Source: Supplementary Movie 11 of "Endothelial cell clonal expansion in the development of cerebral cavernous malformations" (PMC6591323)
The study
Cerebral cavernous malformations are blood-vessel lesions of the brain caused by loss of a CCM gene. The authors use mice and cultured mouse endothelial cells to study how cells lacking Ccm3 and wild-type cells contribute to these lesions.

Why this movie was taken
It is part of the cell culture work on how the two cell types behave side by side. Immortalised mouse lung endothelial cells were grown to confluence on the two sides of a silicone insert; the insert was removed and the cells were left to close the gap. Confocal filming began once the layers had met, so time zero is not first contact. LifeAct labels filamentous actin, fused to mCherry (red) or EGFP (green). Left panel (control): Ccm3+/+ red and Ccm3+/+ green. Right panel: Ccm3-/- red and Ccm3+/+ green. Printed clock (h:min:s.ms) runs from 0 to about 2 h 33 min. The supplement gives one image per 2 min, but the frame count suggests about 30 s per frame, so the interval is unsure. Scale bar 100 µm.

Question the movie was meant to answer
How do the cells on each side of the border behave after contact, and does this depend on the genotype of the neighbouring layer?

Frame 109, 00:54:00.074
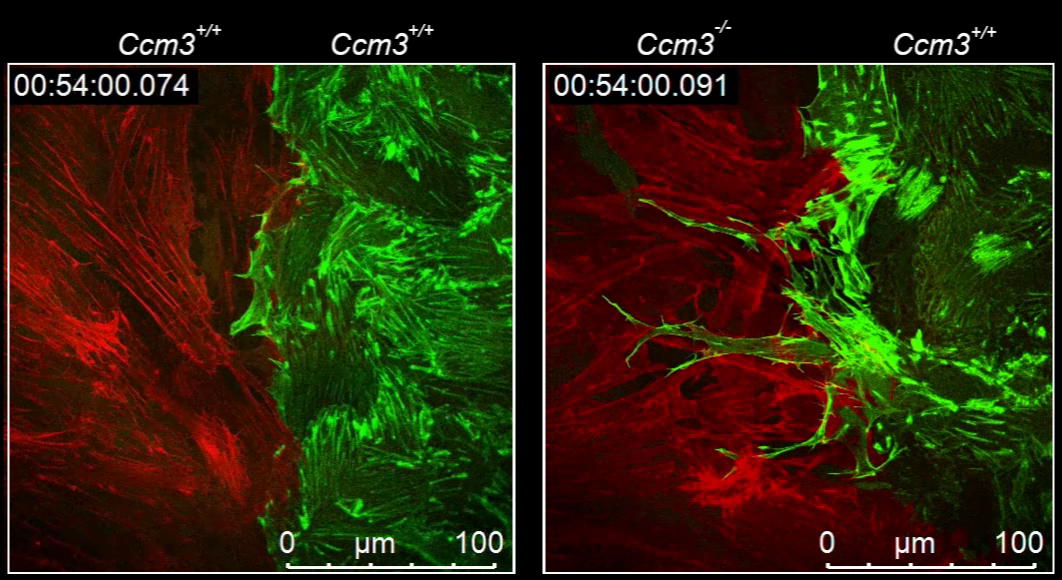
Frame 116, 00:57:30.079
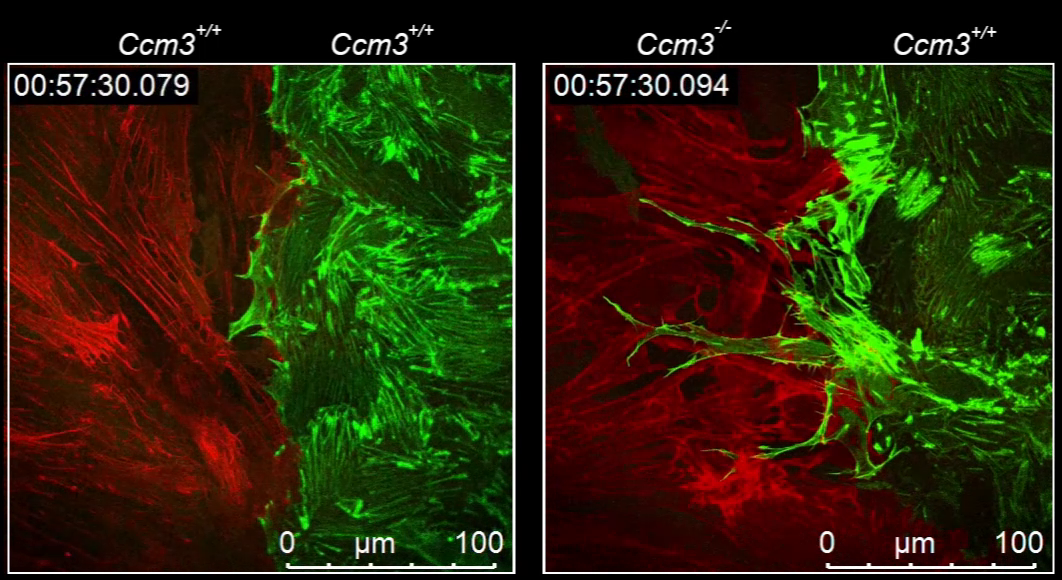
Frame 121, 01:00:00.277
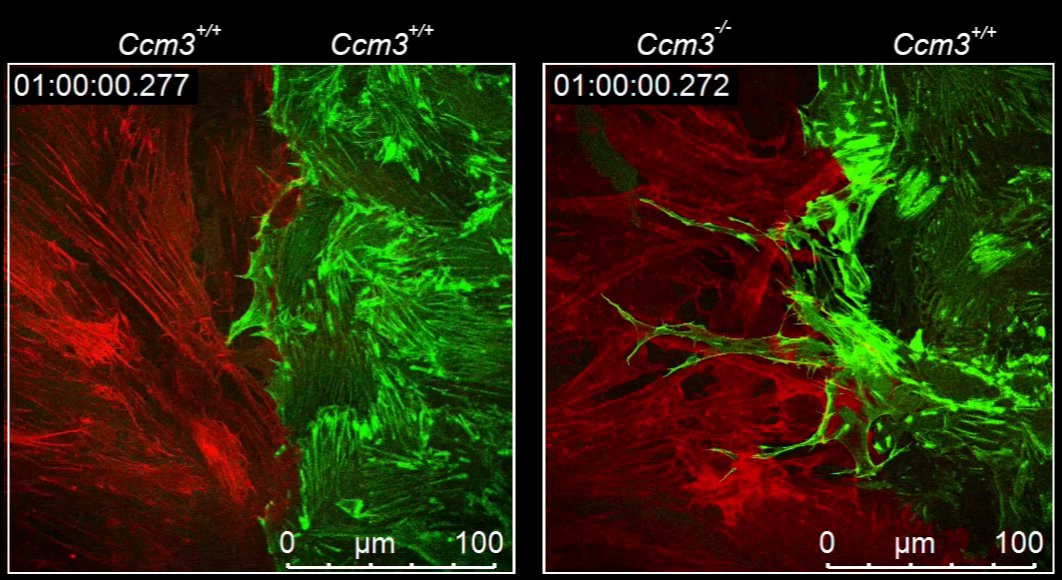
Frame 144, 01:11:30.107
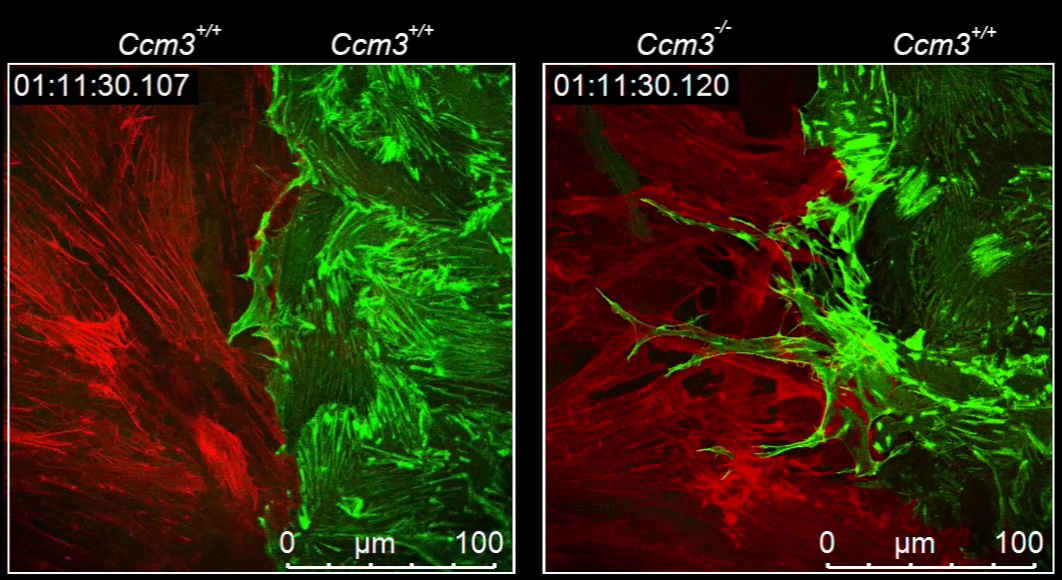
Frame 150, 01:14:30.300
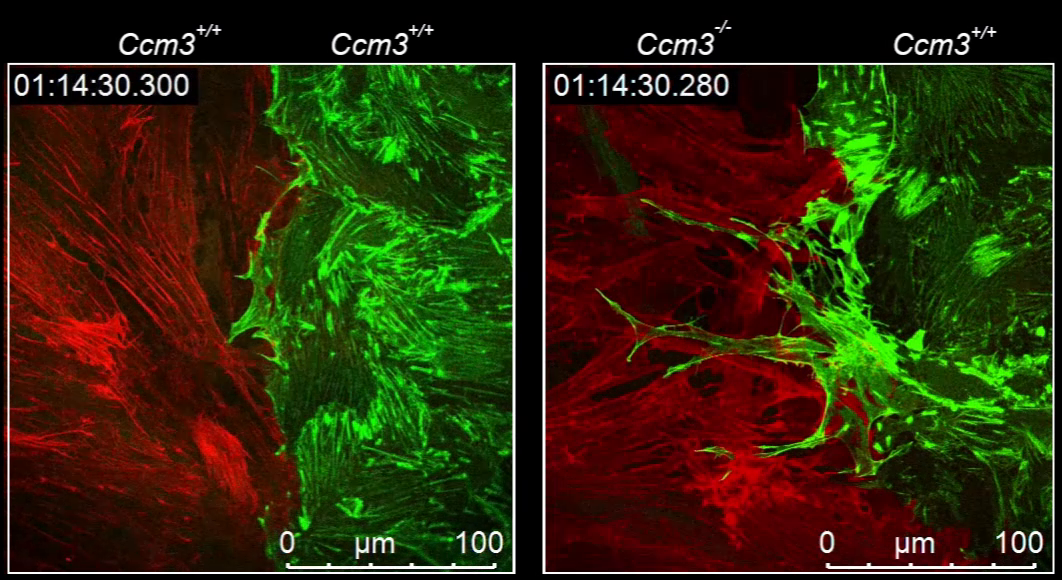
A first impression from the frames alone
The upper process loses its original base to a mutant wedge as the hub arm arrives alongside it. Seen: mCherry-labelled mutant actin enters the openings of the wild-type mesh as bar-like or strap-like structures from about frame 88. The mesh strands thin and the wild-type front condenses into a narrower cable parallel to the border. Meanwhile the hub arm reaches the upper process, so by the end the upper process appears continuous with the arm more than with its old base. Inference: this may be a handover of mechanical support, with the old process or its track reused, rather than two processes meeting by chance. It also shows interpenetration by both genotypes.

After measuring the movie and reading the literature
Invading cell arm changes its attachment point
Where normal blood-vessel cells push thin arms into a layer of Ccm3-lacking cells, two of five cut-off arm pieces ended up joined to a different arm of normal cells, clearly in one film and ambiguously in this one; why this happens was not tested.

What is missing comes first. There is no z-stack, membrane label, single-cell label or ablation, and the control panel has no long processes. Membrane fusion, who owns which process, the cause of the breaks, and any dependence on genotype are therefore untested.

In Movie 11 a long wild-type process lies in the Ccm3-null layer, linked at its base to a perforated actin mesh. Between about frames 60 and 90 that link thins and a tapered stub remains. Its weakest point falls from 42-68 to 21-30, then to 5-15 for stretches. Against a clean break, the link dipped to 22 at frame 11, returns to 24-32 at the end, and a wider measure never reaches zero; a neighbouring branch probably contributes. The stub does not recoil, so there is no sign of tension carried from its base.

The mesh loses most green before frame 106; the large mutant wedge comes after about frame 215, although a small entry exists by frame 45. Red signal at the break point does not rise. The idea that mutant cells cut the base is therefore not supported; filling of vacated space is at least as likely. The front does narrow by one third to nearly one half.

The hub arm starts at frame 121-133, runs beside the stub from 190-210 and joins it in projection at 280-307. The base had thinned about an hour earlier, so the arm did not cause it.

Movie 10 holds the clearest case. A process meets a second wild-type arm at about 864-872 min; its hub link falls from 154 to zero by about 896 while the new link rises above 130. Even there, the hub link had already dropped to 89 before contact, and the process later shrinks.

Other pieces behave differently. The cut tip of the lower Movie 11 process advances about 17 um while isolated and rejoins its own shaft; a small piece beside it vanishes; another Movie 10 process breaks up. The count is thus 2 of 5 joined to a different arm, one of them clear, chosen by eye in two fields.

The paper describes wild-type protrusions into the first mutant row, read as attraction, and Supplementary Fig. 8 prints stills of these times, but neither text nor legend describes base loss or rejoining. Eight searches found no account of it. Joining of endothelial filopodia is known. What remains is a lead: stranded processes may be reused by neighbours.

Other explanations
(a) Actin gap only, membrane neck intact; the pieces never detach: about 30%. FOR: the lower Movie 11 piece advances while apparently isolated and rejoins along its own line; residual link values in the upper one. AGAINST: Movie 10 hub link stays at 0-3 for about 85 min, though LifeAct cannot see a bare membrane.
(b) Chance crossing at different heights: about 15% overall; higher for Movie 11, lower for Movie 10, where tips meet end to end.
(c) Focus, drift or bleaching: under 5%.
(d) Process already separate at time 0: about 5-10%; link 22 at frame 11 for it, continuous at frames 49-73 against it.
Within any of these, mutant cells filling space left by front condensation is at least as likely as active cutting, since mesh thinning precedes the large wedge and red at the break point does not rise.

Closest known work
Nearest opened: PMC6591323 (source; passages, Supplementary Fig. 8): same movies and same wild-type protrusions into the mutant layer; left as new is only that a protrusion can lose its base and end joined to another arm (2 of 5 pieces). PMC6557217 (opened, passages): filopodia of approaching CNS capillaries interconnect before anastomosis; same in that endothelial processes meet; differs in fixed tissue, lumen formation, and no process losing its base in the passages read. PMC9166869 (abstract only): CCM3 knockout cells over-proliferate in co-culture; no process dynamics in the abstract. PMC11473597 (abstract only): material left on retraction fibres behind cells; here the pieces are forward processes. PMC4514802 (abstract only): transformed cells invade a normal monolayer; no process switching in the abstract.

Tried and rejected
Thresholded stub and tip tracking was unstable as the shaft faded; replaced by profile correlation and weakest-link measures. The corridor-wide link for the old base does not show clean loss and probably includes a neighbouring branch; it is reported as counter-evidence. A faint green object near the upper tip was considered as a parent cell; it changes independently. Genotype specificity of mutant entry: red in old green territory grows by about 400 um2 in control and about 1,560 um2 in the mutant panel, and red windows open in the control front too; with one field each this is no test. In Movie 10 the bright area of the taken-over process in the fixed window shrinks from about 179 to 86 um2 (approximate scale), so it is partly withdrawn after the switch.

